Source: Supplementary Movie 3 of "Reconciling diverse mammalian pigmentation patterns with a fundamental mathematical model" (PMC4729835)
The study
The authors film melanoblasts, the embryonic precursors of pigment-producing melanocytes, in developing mouse embryos and skin, and use the measurements to build a stochastic model of how these cells colonise the trunk skin.

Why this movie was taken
It is part of the basic description of melanoblast behaviour in the epidermis. Skin from the flank of an embryonic day 14.5 mouse embryo is kept alive in culture, held against a gas-permeable membrane at 37 °C. At this stage melanoblasts are labelled with EYFP (yellow) using Tyr::Cre with the R26R-EYFP reporter; other skin cells are not labelled. The caption names no mutation or treatment. Single panel, confocal microscope, 20x objective. The printed clock runs from 0 to 870 min; the methods give 2-min intervals for skin, but the number of distinct frames suggests slightly longer spacing. Scale bar 100 µm. The orientation of the dorsoventral axis is not given.

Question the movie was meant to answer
How do individual melanoblasts behave in the epidermis over time, in terms of movement, its direction if any, and division?

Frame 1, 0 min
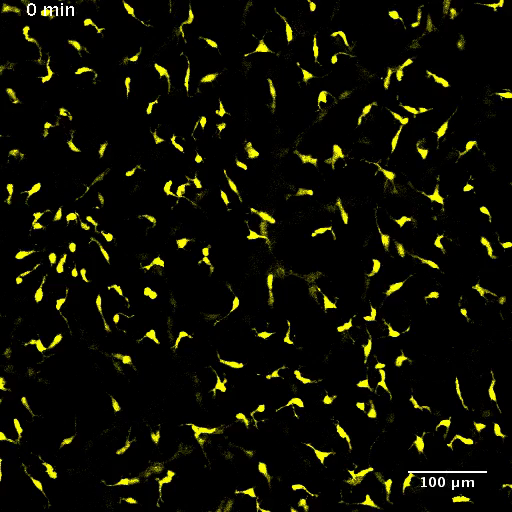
Melanoblasts, the neural crest-derived precursors of pigment cells, are spread through embryonic flank skin as a population of mostly separate, elongated cells. By E14.5 many have crossed from the dermis into the epidermis, where other work shows them threading between unlabelled keratinocytes, which supply Kit ligand that supports their survival, proliferation and migration. Cre driven by the tyrosinase promoter has recombined R26R-EYFP in these cells, so EYFP reports lineage and fills the cytoplasm; it does not measure pigment production. The dark spaces are therefore packed with skin cells, not empty.

Well over a hundred melanoblasts already occupy this field, so the skin is colonised but still sparsely. Most have a compact body with one or two thin processes, and some have three or more, the shapes expected of cells probing for a path between neighbours. Their long axes point many ways, giving no obvious common heading. Spacing is uneven: one group of short, rounded cells is crowded together, possibly at a forming hair follicle, though no follicle marker confirms this. Fainter, blurred cells probably lie deeper, perhaps in the dermis.

A single frame cannot show movement or division. Following individual cells will test whether they travel directionally or wander, and how often they divide.

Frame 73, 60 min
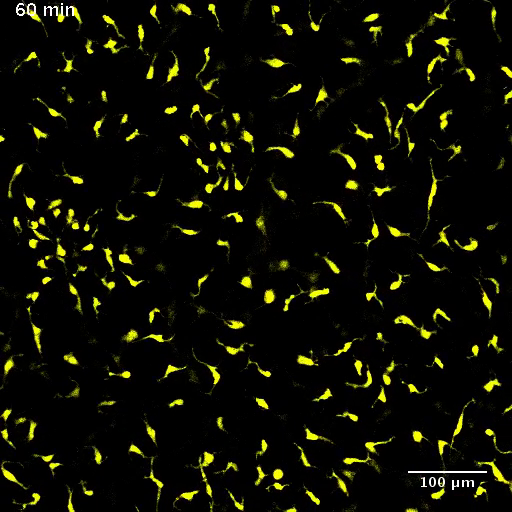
Melanoblasts are actively migrating: within an hour almost every cell has shifted, and the cells keep extending, bending and retracting their processes. Neighbours take different headings, so there is no obvious common drift. This fits individual wandering, with each body probably pulled by actomyosin behind a protrusion that finds a gap between keratinocytes.

Some melanoblasts are also dividing. Two cells in the upper right half lost their processes and were round by 40 min, then became close-set pairs by 50–60 min, as expected of mitotic rounding and cytokinesis; a cell in the crowded group did much the same slightly earlier. Two other rounded cells are now present, possibly entering mitosis.

The crowded group persists, and a second has gathered nearby, where cells were looser at the start. Its rapid appearance suggests local recruitment or retention more than proliferation, strengthening the case for forming follicles, perhaps through placodal Kit ligand, though neither is labelled here.

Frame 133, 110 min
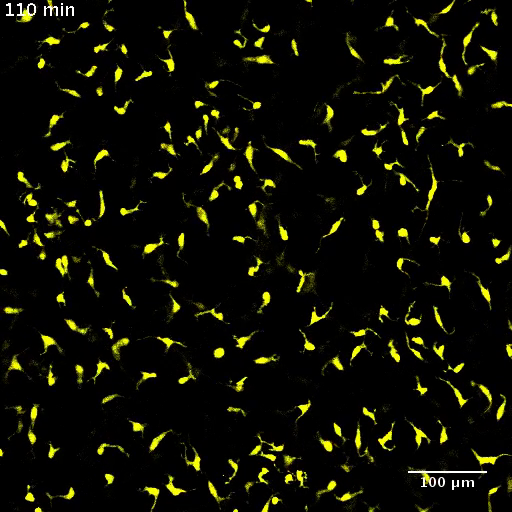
Melanoblasts keep migrating independently and dividing, but they do not all move equally. Most have changed position and reshaped their processes, again without a shared heading, whereas one very long cell in the upper right half has stayed almost in place, flexing its processes. It may be anchored, confined between keratinocytes, or simply pausing.

Near the lower right, one cell loses its last process after 60 min, is a smooth sphere from about 66 to 78 min and two-lobed by 82–84 min; process-bearing cells occupy its place by about 94–100 min. Division therefore interrupts migration only briefly. A close pair in the upper right half marks another recent division, and a newly rounded cell near the centre may be next. Rounding does not always lead there: of the two cells round at 60 min, the lower one splits by about 76–80 min, but the one near the centre simply puts out processes again.

Both earlier crowded groups persist: the one near the left edge still holds about twice as many cells as an average patch of the same size, and the upper-middle one nearly as many. A third has gathered near the lower edge since about 84 min. Persistence at fixed places fits retention at forming follicles, though no follicle marker confirms it.

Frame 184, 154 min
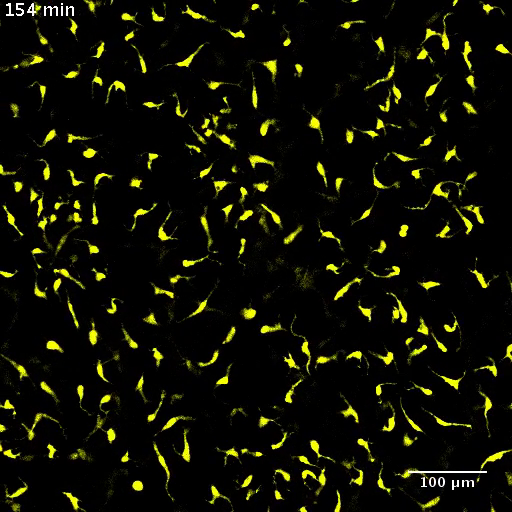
Melanoblasts keep wandering individually, and how far each one gets depends on how its protrusions fare. Left of centre, one cell sends a long process between its neighbours by about 132 min and elongates along it, and its body follows by about 20 µm by 154 min. A slender neighbour mostly flexes in place. The very long cell in the upper right half also stays local but draws into a more compact, branched form, so it is remodelling rather than inert. A protrusion that gains traction can therefore lead the body, while others probably only explore.

Division continues: a cell right of centre rounds up from about 116 min, stays spherical to about 148 min and is two-lobed by 154 min, consistent with cytokinesis. The rounded cell near the centre is lobed by about 126–130 min, and its two daughters bear processes by 140–148 min and lie roughly 25 µm apart at 154 min. Another cell, near the lower edge, is now spherical and may be in mitosis.

Compact cells still crowd near the left edge and in the upper middle. The places stay the same while the cells within them shift, as expected if individuals turn over at stable sites.

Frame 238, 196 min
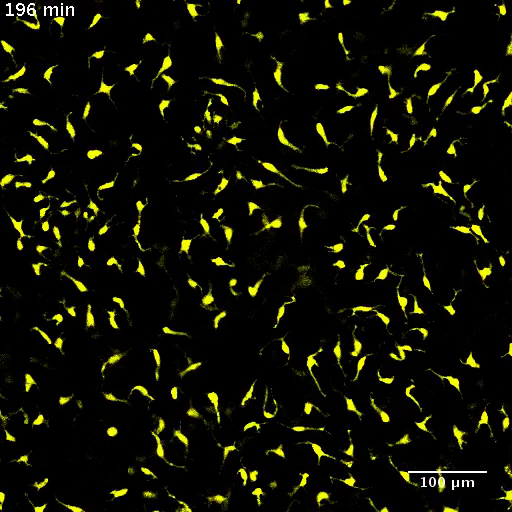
Melanoblasts combine short runs of persistent travel with stalling. Near the centre, one compact cell travels roughly 30 µm in about 40 min, putting out a process and lengthening on the way. Farther down, another cell keeps its body nearly still while a long process curves back around it. Directional persistence without a shared heading fits individual path-finding between keratinocytes better than a tissue-wide cue, though this interval alone cannot exclude a weak bias.

Proliferation accompanies this wandering. The two-lobed cell right of centre still looked paired at 166 min, but process-bearing cells, probably its daughters, occupy its place by about 184 min. In the upper left, a cell is round from about 174 to 192 min and elongated by 196 min, possibly starting cytokinesis. Another, at lower left, loses its processes by about 184 min and is a smooth sphere by about 192 min.

Small, compact cells still crowd at the left edge and upper middle, strengthening the idea of stable, possibly follicular sites.

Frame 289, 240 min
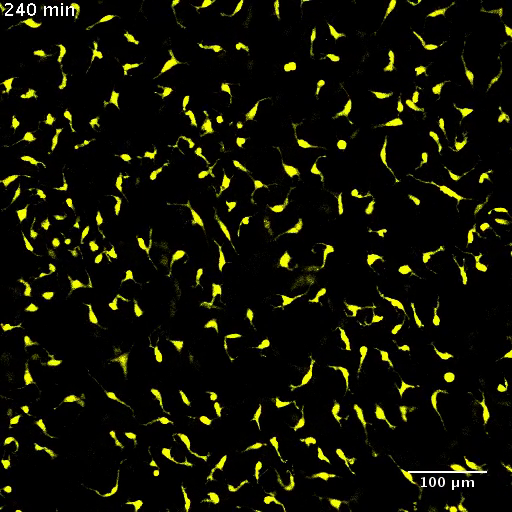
Melanoblasts are switching between migration and division. One cell above centre was travelling with a process at 196 min, was still elongated at 226 min, and had become a smooth sphere by 240 min. Mitotic entry probably dismantles its adhesions while cortical actomyosin tension rises, so it loses its processes and stops crawling. Higher up, a cell round at 234 min is two-lobed by 240–242 min, consistent with cytokinesis. The sphere noted at lower left had become a close pair by 204 min, supporting mitosis; two elongated cells nearby at 240 min are its daughters. Another sphere has appeared at lower right.

Elsewhere, a cell near the centre moves its body roughly 25 µm along the process it had extended, whereas the long cell in the upper right half stretches again without travelling far. No common heading emerges. Compact cells still crowd the left edge at well over twice the average density. The upper-middle cells have lengthened and spaced out a little, but they too remain about twice as dense as the field, so both places keep holding cells.

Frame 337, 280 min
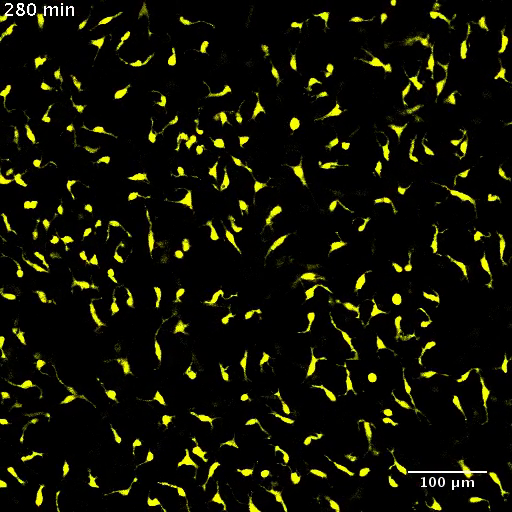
Melanoblast proliferation is now especially clear, with several crawling cells entering and completing division. Left of centre and right of centre, process-bearing cells round up by about 254 min and have become close pairs by 280 and 266 min. Near the lower right, another is round from 254 to 266 min and splits by about 270 min, so rounding lasts roughly 15–25 min. The sphere noted at lower right looked two-lobed by 246 min, supporting mitosis. New spheres right of centre replace process-bearing shapes within minutes, probably the next to divide.

Migration continues without a shared heading. Near the centre, two cells each travel roughly 35 µm and converge, closing from about 50 to 20 µm apart along processes that meet beside a blurred, probably deeper cell, and remain close at 280 min. Contact thus does not force immediate separation here, although repulsion could follow later.

The upper-middle cells are compact again and as crowded as before, so this site, like the one at the left edge, keeps holding cells while individuals change shape.

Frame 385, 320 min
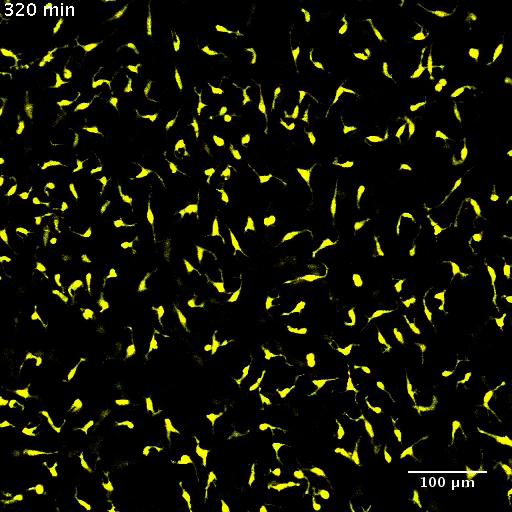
Melanoblasts are passing through division quickly while the rest of the population keeps migrating. The spheres noted right of centre divide: two are two-lobed by about 294 min. A third, above centre, is two-lobed by 300 min, and process-bearing cells, probably its daughters, stand in its place by 320 min. Four other cells have since rounded, one by 300 min and the rest by about 306 min, and all are two-lobed or lengthening at 320 min. The left-hand pair from 280 min stays joined until about 300 min before loosening, so separation can take longer than rounding.

One spindle-shaped cell left of centre moves about 30 µm in 40 min along the long process ahead of it, leaving a thin trailing one. This steady advance suggests that its leading protrusion held traction while the rear contracted.

The two cells that met near the centre are no longer side by side, so contact was transient, though repulsion is unproven. Headings remain mixed. Compact cells persist at the left edge, but the upper-middle group is looser again.

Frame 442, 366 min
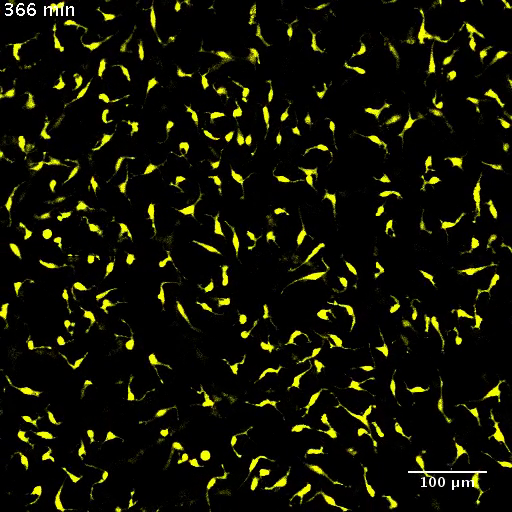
Melanoblast daughters resume protrusion before they move far apart. Of the dividing cells noted at 320 min, one below and right of centre stays two-lobed to about 328 min, puts out processes by 336–344 min, and gives elongated, adjoining cells afterwards. Another, right of centre, becomes two distinct cells by about 336–344 min, yet its probable daughters are only about 20 µm apart at 366 min. Reassembly of adhesions and leading protrusions thus seems quick, while dispersal depends on later wandering. New spheres at far left and at lower left of centre are likely next to divide.

Mobility remains uneven. Several elongated cells left of centre keep almost the same position and orientation for 46 min, perhaps held by adhesion or by tight keratinocyte spacing, while others nearby rearrange. This argues against bulk tissue drift as the main source of movement.

Compact cells have regathered in the upper middle while the left-edge group is looser, so both sites fluctuate; a follicular cause remains unproven.

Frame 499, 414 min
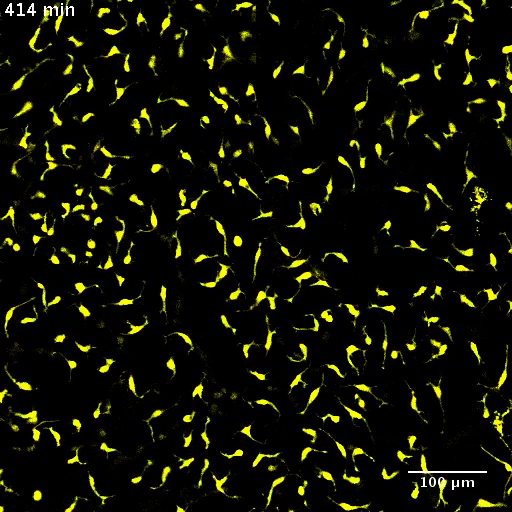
Melanoblasts keep balancing proliferation with wandering, and two now appear to die. At the right side, a process-bearing cell becomes ragged from about 390 min and is a cloud of small EYFP fragments by 400 min, still there at 414 min. At lower right, a branched cell that looks intact until about 406 min breaks into a second speckled patch by 410–414 min. Such abrupt break-up suggests apoptosis, although neither death nor its cause is marked; stress in culture is possible.

Division is clearer. The sphere at lower left of centre, expected to divide, is two-lobed by about 376 min, and elongated, process-bearing cells, including its daughters, lie nearby by 414 min. Right of centre, another cell is a smooth sphere at 392–400 min and two-lobed by 406 min, again a fast transition. The far-left sphere instead fades into an irregular profile after about 380 min without a visible split, so it may have been a cell seen end-on.

More than a dozen compact cells now crowd near the left edge while the upper-middle group disperses. Some may be oriented perpendicular to the skin surface, perhaps entering a follicle, so that only short profiles show. Elsewhere headings remain mixed.

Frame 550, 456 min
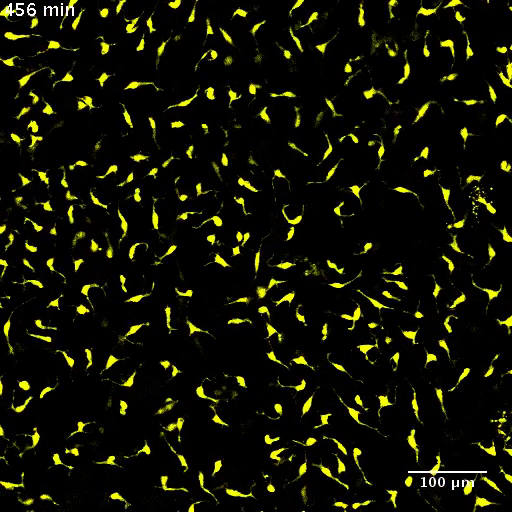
Melanoblasts at the left edge are returning to an exploratory shape: many of the crowded compact cells lengthen, and visible processes are back by 456 min. They stay about as densely packed as before, so the group is changing shape more than dispersing. Some may have tilted back into the skin plane, which fits my vertical-orientation idea but weakens lasting entry into a follicle.

Proliferation continues. Left of centre and a little above, a compact cell becomes a sphere by 422 min and two-lobed by 430–436 min, and its daughters lie about 20 µm apart at 456 min. Farther down, a process-bearing cell is round from about 424 to 436 min, two-lobed by 440 min and replaced by a close pair by 456 min. At lower left, another has been rounded since about 430 min without splitting, possibly in mitosis.

The EYFP fragments at the right become sparser and more beaded in both patches, consistent with apoptotic bodies dispersing, perhaps as neighbouring cells engulf them. An intact-looking melanoblast now lies within the upper patch, so the debris evidently does not exclude others. Elsewhere, headings stay mixed.

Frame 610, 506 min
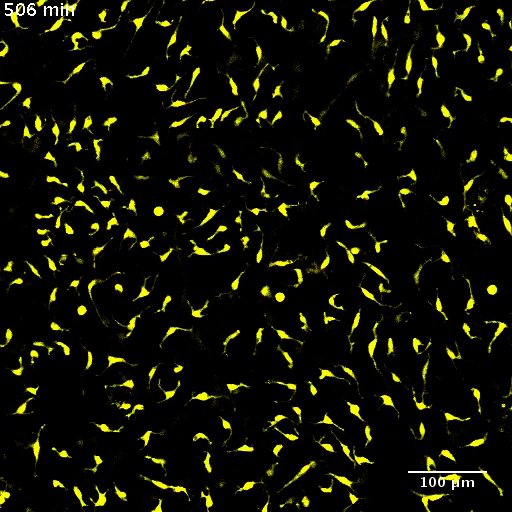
Several melanoblasts are entering mitosis together. By 506 min smooth, process-free spheres have appeared near the centre, at the far right, left of centre and at lower left; the first two were already round at 500 min. The cell left of centre was compact with a short process at 500 min and spherical six minutes later, so protrusions collapse quickly once rounding begins. None of these spheres has visibly split yet. The lower-left cell that was round at 456 min has instead put out a process again by about 462 min as a single cell, so rounding alone need not mean division.

In the upper left, a row of melanoblasts lies near-parallel from about 484 to 506 min, along one side of a band where cells are blurred. At the far left edge cells vanish over the same minutes. Within the blurred band, cells sharpen at 504 min and blur again at 506 min, faster than crawling could explain. The sheet has therefore probably wrinkled out of the imaged plane, so the row's alignment and the emptying of the edge need not reflect guided migration or cells leaving. Just inside that edge compact cells still crowd as densely as before. The long-process cell just below them barely moves.

EYFP debris at the right keeps thinning, consistent with clearance.

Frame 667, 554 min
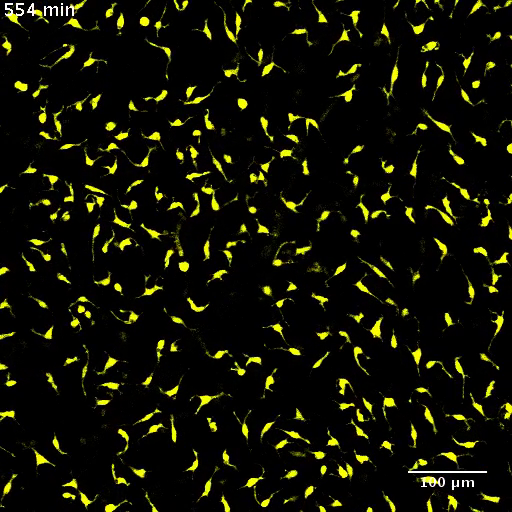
Melanoblasts are completing the divisions that began around 506 min, and the daughters resume crawling quickly. The sphere near the centre is two-lobed by 514 min and a close pair by 524 min; its daughters have processes by 532–540 min and lie about 25 µm apart at 554 min. The faint, probably deeper cell beside them stays put, so they are dispersing by their own motility, not by drift. The spheres left of centre and at lower left are two-lobed by about 524 min, and the far-right one by about 514 min. Elsewhere a spindle-shaped cell at 546 min is rounded by 554 min, among several newly rounded cells.

The aligned row in the upper left breaks up as cells in the blurred band beside it come back into view, which fits a tissue wrinkle relaxing. Melanoblasts in the left-hand crowd thin only slightly and remain denser than the field average.

Debris at the right is almost gone, consistent with clearance. A granular EYFP streak left of centre appears suddenly by 508 min, along with other cells around it, so it is more likely a deeper structure brought into view than a newly dying cell. Near the centre, a melanoblast curves a long process around faint beads, perhaps debris inside unlabelled neighbours.

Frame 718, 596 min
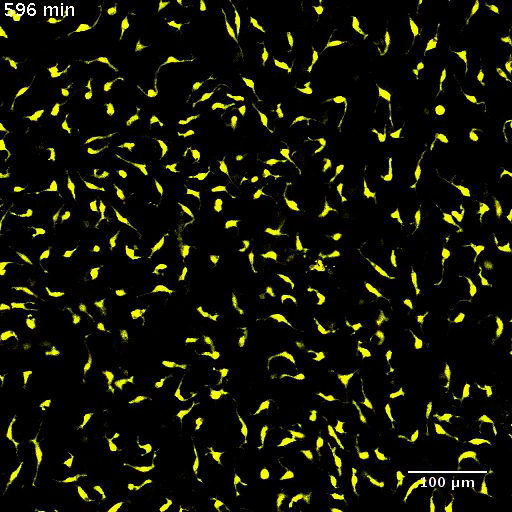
Melanoblasts keep renewing their numbers while dispersing one by one. The sphere left of centre stays round until about 566 min and is two-lobed by 570–576 min; its daughters are elongated and about 30 µm apart at 596 min, so dispersal restarts within roughly 20 min. Just above, another cell is a smooth sphere by 576 min and two-lobed by 596 min, matching the 15–25 min of rounding seen earlier. New spheres at upper right and near the lower edge are probably next.

Right of centre, a tight cluster of EYFP beads is bright from 582–584 min. A faint granular body was already there and brightened within a single 2-min step, so it probably came into focus; it may be old debris or a deeper cell, and nothing here shows a melanoblast dying at that moment. The older granular streak left of centre barely moves or thins, unlike the earlier debris; this favours a deeper, stationary EYFP-positive cell over fragments being cleared.

Migration stays individual: a long spindle cell right of centre hardly shifts while its neighbours rearrange, and headings remain mixed.

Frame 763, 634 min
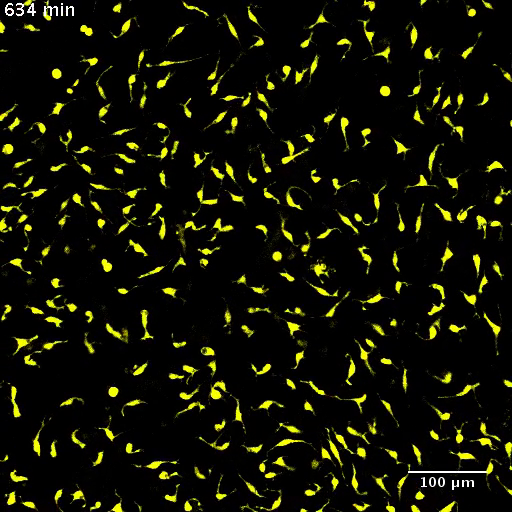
Melanoblasts keep dividing within a population of independently moving cells. The upper-right sphere is two-lobed by about 604 min, and elongated cells, probably including its daughters, lie nearby by 634 min. The sphere near the lower edge, still round at 610 min, is two-lobed by about 612–614 min and now a close pair. Another wave follows: a cell at upper left, round by about 618 min, is two-lobed by 632–634 min, while at least four other cells are smooth spheres. Left of centre, a process-bearing cell at 622 min has drawn into a notched, peanut shape by 626 min without first becoming a sphere, so it is more likely still rounding than dividing. One of the new spheres still bore a process at about 626 min, so processes can be lost within minutes.

In the upper right half, two neighbours move in roughly opposite directions, about 28 and 20 µm in 38 min; bulk tissue flow would not separate them like this. Nearby, the long spindle cell shortens almost in place, so retracting a process need not pull the body forward.

The bead cluster right of centre persists, with a brighter, compact core from about 616 min where a live cell seems to overlap it. The granular streak stays fixed, as a deeper cell would.

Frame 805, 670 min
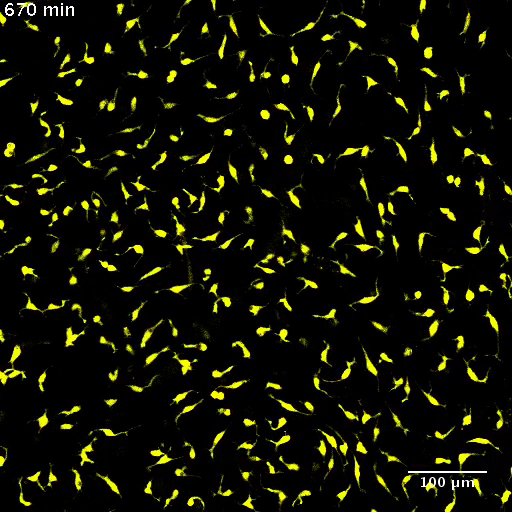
Melanoblasts keep dividing in overlapping rounds. The central sphere is two-lobed by 646 min and a pair by 654 min, and its daughters bear short processes by 670 min. Below centre, another cell is round from about 646 to 658 min, two-lobed by 664 min and paired at 670 min. Toward the right edge, two cells that were round at 656 min have both divided or begun to. Left of centre, the notched cell finishes rounding by about 642 min, stays a sphere to about 652 min and is two-lobed by 656 min. New spheres above centre are probably next.

The bead cluster fades to a few specks within 36 min, through engulfment by neighbours or by slipping out of the imaged plane again. A process-bearing melanoblast moves away from it, so the bright core was probably partly this live cell. More of the granular streak is visible below its earlier end; a deeper cell may be extending, or the depth may have changed. Headings remain mixed.

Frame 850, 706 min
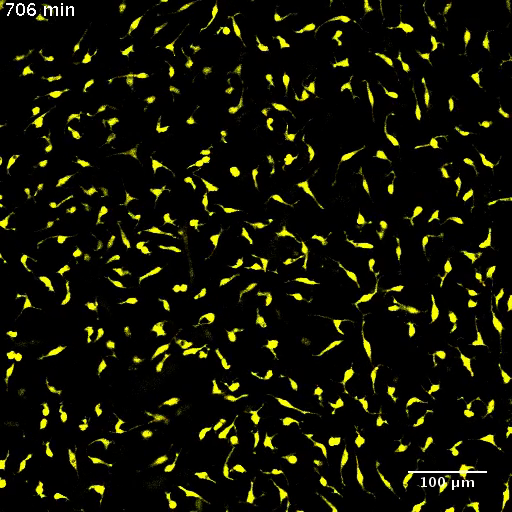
Melanoblasts are still cycling rapidly between crawling and division. Left of centre, a spindle cell keeps a long process until about 684–686 min, is spherical by about 690 min and two-lobed by 700–702 min, so collapse of its shape and cytokinesis together take under 20 min. A cell just above it and another at the left edge also go from process-bearing through spherical to two-lobed. A lower-left cell, spherical from about 680 min, splits by 700 min into two cells about 15 µm apart. Of the three spheres above centre, two have divided, by about 678 and 686 min, whereas the third lengthens again after about 684 min without a visible split, so it may have paused or been seen end-on. A fresh sphere lies to their lower left. The pair below centre has regained processes by about 694–702 min.

Protrusion again need not mean travel: one elongated cell left of centre stretches a process at 684–688 min, then retracts it by 694 min with little body displacement. Long cells at lower right stay put while others rearrange, without a shared heading.

A granular patch at lower left may be dying or deeper cells. The older streak has not advanced, weakening my suggestion that it is extending.

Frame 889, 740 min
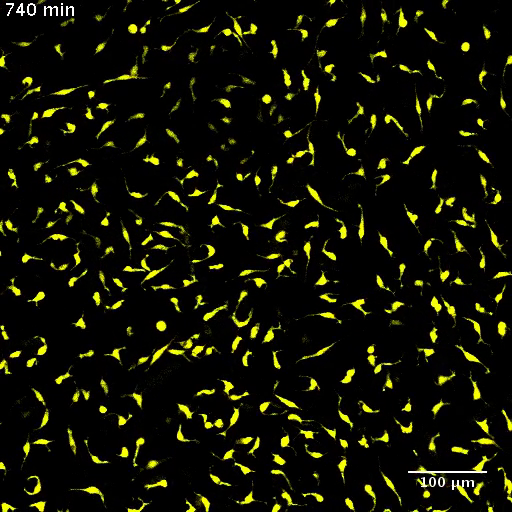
Melanoblasts are leaving migration for division from very different shapes. Below and right of centre, a cell still stretched into a long spindle at 706 min is compact by 714 min, a smooth sphere at 718–724 min, lobed by 730–734 min and a close pair at 740 min. Stretched melanoblasts therefore remain able to divide, and cortical contraction can probably overcome their adhesions within minutes. A neighbour with a process rounds by about 724 min and is two-lobed by 734 min, a slightly shorter rounding phase than most seen here. Spheres left of centre and at upper right, round since about 730 min, are probably next.

Near the centre, one melanoblast sweeps a long process into a deep curve from about 724 min, and others bend into arcs by 740 min, perhaps following boundaries of unlabelled cells. No shared heading appears.

The granular streak is nearly lost by 740 min, as is the lower-left patch; changing depth or clearance could explain either.

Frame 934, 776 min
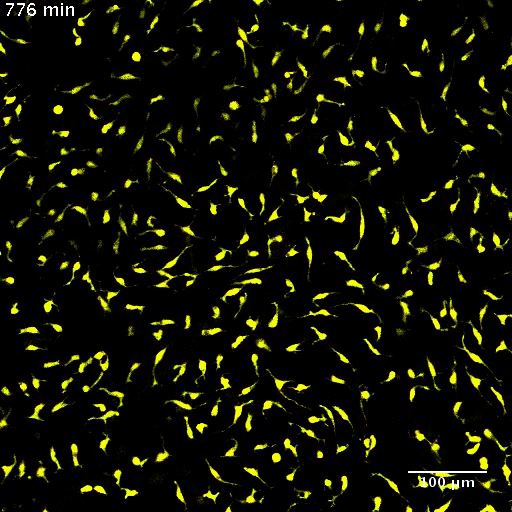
Melanoblasts are finishing one round of divisions as others begin, and daughters return quickly to a crawling shape. Right of centre, a cell is spherical by 754 min and two-lobed by about 764 min, and process-bearing cells, probably its daughters, occupy its place by 776 min. At upper right, one cell round at 758–764 min is lobed by 772 min. Where the upper-right and left-of-centre spheres stood at 740 min, pairs of elongated cells now lie about 15–25 µm apart, probably their daughters. New spheres in the upper left and near the lower edge are likely next.

The deeply curved cell near the centre folds into a tight ring by 754 min and is compact by about 764 min, ending little displaced. Other arcs have also opened or dispersed, so any boundary they followed guided them only briefly. A long cell right of centre stays in place as its ends stretch and bend, so neither tissue flow nor a shared heading dominates.

